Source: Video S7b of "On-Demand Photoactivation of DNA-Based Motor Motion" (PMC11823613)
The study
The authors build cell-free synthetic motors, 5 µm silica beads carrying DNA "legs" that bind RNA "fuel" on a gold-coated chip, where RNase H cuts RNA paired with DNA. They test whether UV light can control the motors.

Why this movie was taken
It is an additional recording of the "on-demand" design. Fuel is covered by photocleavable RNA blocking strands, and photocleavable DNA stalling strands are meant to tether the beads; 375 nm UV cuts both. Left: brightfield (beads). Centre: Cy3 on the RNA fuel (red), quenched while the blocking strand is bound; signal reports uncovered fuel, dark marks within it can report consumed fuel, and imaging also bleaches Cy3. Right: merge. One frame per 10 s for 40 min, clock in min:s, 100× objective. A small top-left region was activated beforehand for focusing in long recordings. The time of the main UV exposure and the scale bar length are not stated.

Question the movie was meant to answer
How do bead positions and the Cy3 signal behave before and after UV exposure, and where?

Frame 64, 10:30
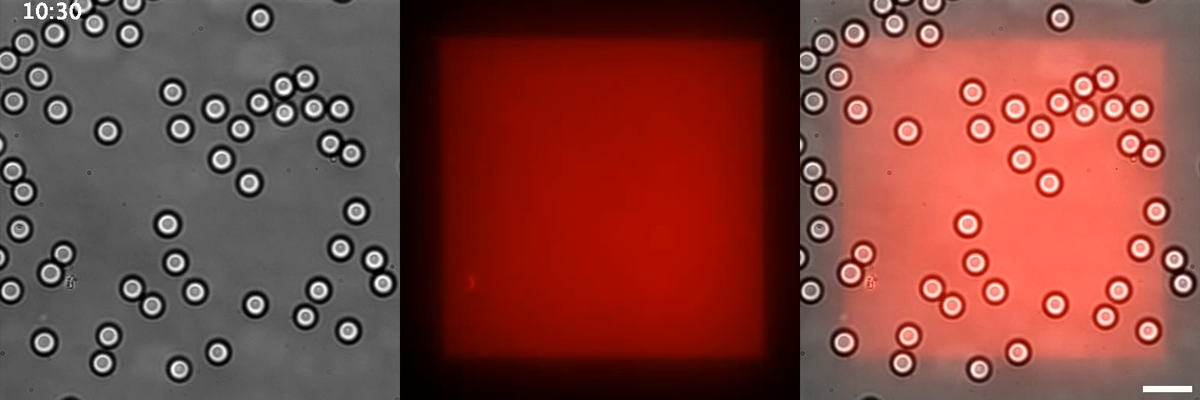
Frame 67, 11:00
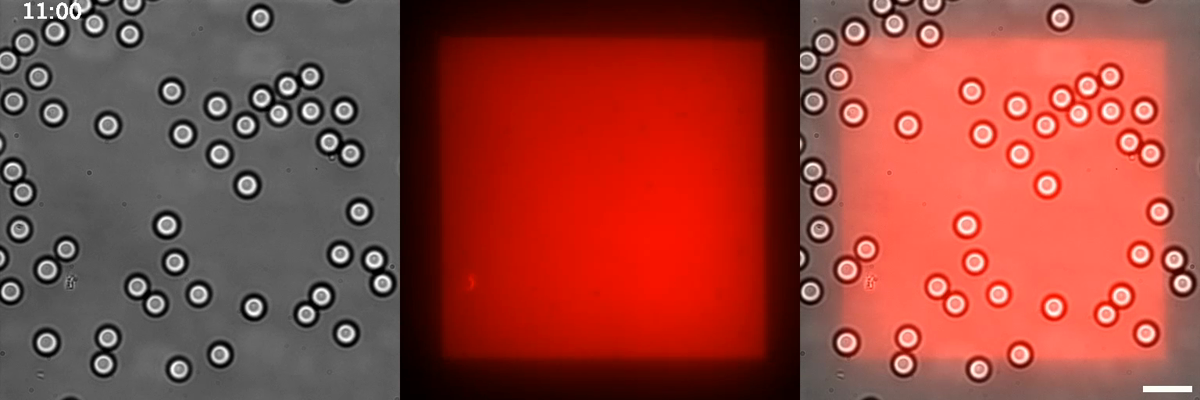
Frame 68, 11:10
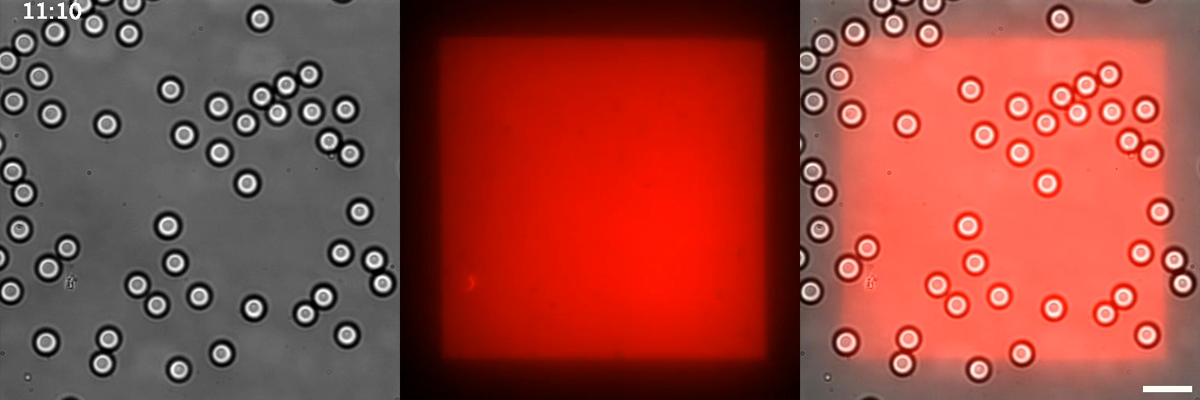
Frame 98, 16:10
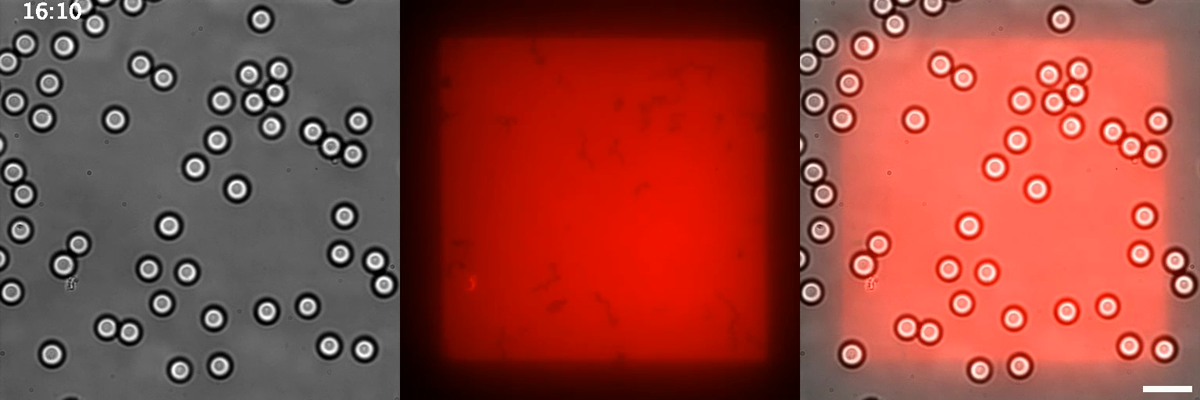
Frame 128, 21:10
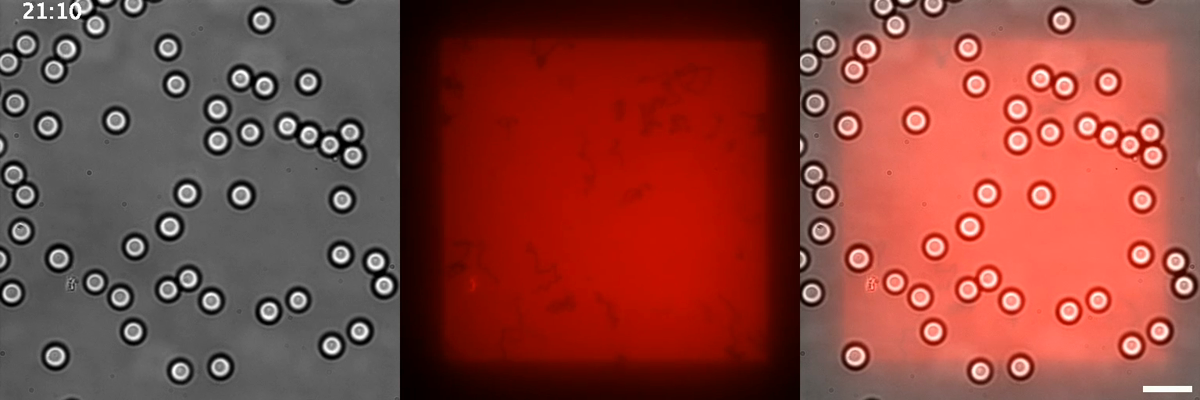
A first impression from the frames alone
A motor walks off the uncovered ground and stops for good just beyond the edge. This bead starts just inside the lower border, moves sideways and outward in the first minutes, and by about 14:40 (frame 89) is centred slightly past the bright edge. It then holds for about 25 minutes apart from drift. On fuel that is still mostly blocked it should find few footholds, and intact stalling sites might catch it again. It is a single-bead case of the light boundary acting as a stop, and the notes do not single it out.

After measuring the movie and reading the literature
One motor stops just past the lit edge
One bead crept about 1.3 µm past the edge of the UV-uncovered square and stayed there for about 26 minutes, but the only other bead to cross clearly came back and nine of the ten long stops in this movie were deep inside the square, so the edge is not shown to be a stop.

What could not be shown comes first. Only two inside-starting motors clearly crossed the border in two movies; one stayed and one returned. No second exposure exists to test restarting. The edge is therefore not established as a stop.

The observation itself holds for its one bead. Anchored before UV 2.1 µm inside the steepest Cy3 gradient, it wandered sideways and outward after 10:10, crossed near frame 75, and from frame 84 to the end sat 1.2-1.5 µm outside. Drift does not explain it, and no bead came within 6.3 µm.

The border is graded: at the stop, displayed Cy3 is about half of plateau, part of it haze. All 4 beads starting 0.4-0.9 µm outside were released; 12 of 14 starting at least 1.9 µm outside stayed within 1.2 µm. The bead thus stopped between the released and held groups, where lack of fuel or re-anchoring could act; that step is inference. Bead 30, untouched and 3.8 µm outside, came loose and was held again elsewhere, so re-holding on unexposed ground was seen once.

Several measurements go against a special edge. Nine of ten stops of at least 10 min lie 8-28 µm inside, and S7a adds three deep inside. At the interior rate one outside stop has p = 0.24. Bead 5 went 2.6 µm out and came back; it may have been pushed out by bead 7, but its return followed loss of contact. Motors do not slow near the border; they move more per minute there than deep inside. Bead 12, outside, slid when touched and moved again later.

In its favour, long stops were absent 0-5 µm inside, and this stop survives all nine threshold settings.

Jitter and Cy3 loss did not separate tethered, starved and faulty motors. The cause is untested.

Figure 5b draws this very trajectory ending at the dashed border; the passages read do not comment. The paper attributes stalls to incompletely uncovered fuel, reports faulty motors, and S6 treats a fuel boundary. Tether-induced stalling is known from Rolosense.

Commitment: effect of partly exposed ground 45%, ordinary stop 45%, other 10%. What remains new is the measured position and duration of one stop.

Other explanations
1. Ordinary stop or faulty motor (45%). For: 9 interior stops here and 3 in S7a; the paper reports about 17% faulty motors at full activation in the non-stalling design. Hold jitter of bead 26 (32 nm) overlaps interior stopped beads (26-134 nm) and outside anchored beads (35-76 nm). Against: the position between released and held beads; no long stops in the 0-5 µm inner rim.
2. Re-anchoring to intact stalling strands (about 25%). For: bead 30, 3.8 µm outside and never within 10 µm of another bead, came loose around frames 171-180, moved up to 2.9 µm and was held again at a new spot to the end, so one bead was re-held on unexposed ground. Against: bead 5 returned from 2.6 µm outside; beads 30 and 12 show outside anchoring can fail. Bead 12 moved 2.6 µm as bead 32 touched it (frames 206-210, closest 4.65 µm) and another 2 µm later.
3. Too little uncovered fuel (about 20%). For: reduced Cy3; Cy3 loss flattens when the bead stops. Against: interior stopped beads 19 and 39 show the same loss-then-plateau; no slowing on approach.
4. Collision jam: excluded in all frames.
5. Drift or moving edge: excluded; the edge drifts with the beads.
Caveat on bead 5: it touched bead 7 at frames 182-191, so it may have been pushed out. It reached its furthest point (about frame 195) and returned after contact ended, so its return is not a contact artefact but its exit may be.

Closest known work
PMC11823613 (source, opened): nearest. Same bead plotted in Fig 5b; stalls attributed to partly uncovered fuel; S6 boundary behaviour. Left as new: only the measured position and duration of one stop, and its comparison with interior stops.
PMC11273449 Rolosense (opened at the 'stall' passages): same 5 µm motors halted by extra tethers that out-pull the motor. Same principle as re-anchoring; no light boundary.
PMC10891099 Lawnmower (opened): burnt-bridge motor in walled channels with quasi-immotile periods; confinement is physical.
PMC13046739 and PMC12670994 appeared in searches, not opened.

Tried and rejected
Jitter to tell tethered from stalled beads: ranges overlap. Cy3 loss under the stopped bead: same curve under interior stopped beads; one outside control (bead 3) is distorted by the border. Stop rate by distance: too few outside bead-frames, p = 0.24. Slowing on approach to the edge: not found, motors are faster near the border than deep inside. Side result: no stop of at least 10 min after movement within 0-5 µm inside in either movie, though with a 5 min window and looser tolerance 1-4 appear in this movie; beads are not independent and it was not pursued.

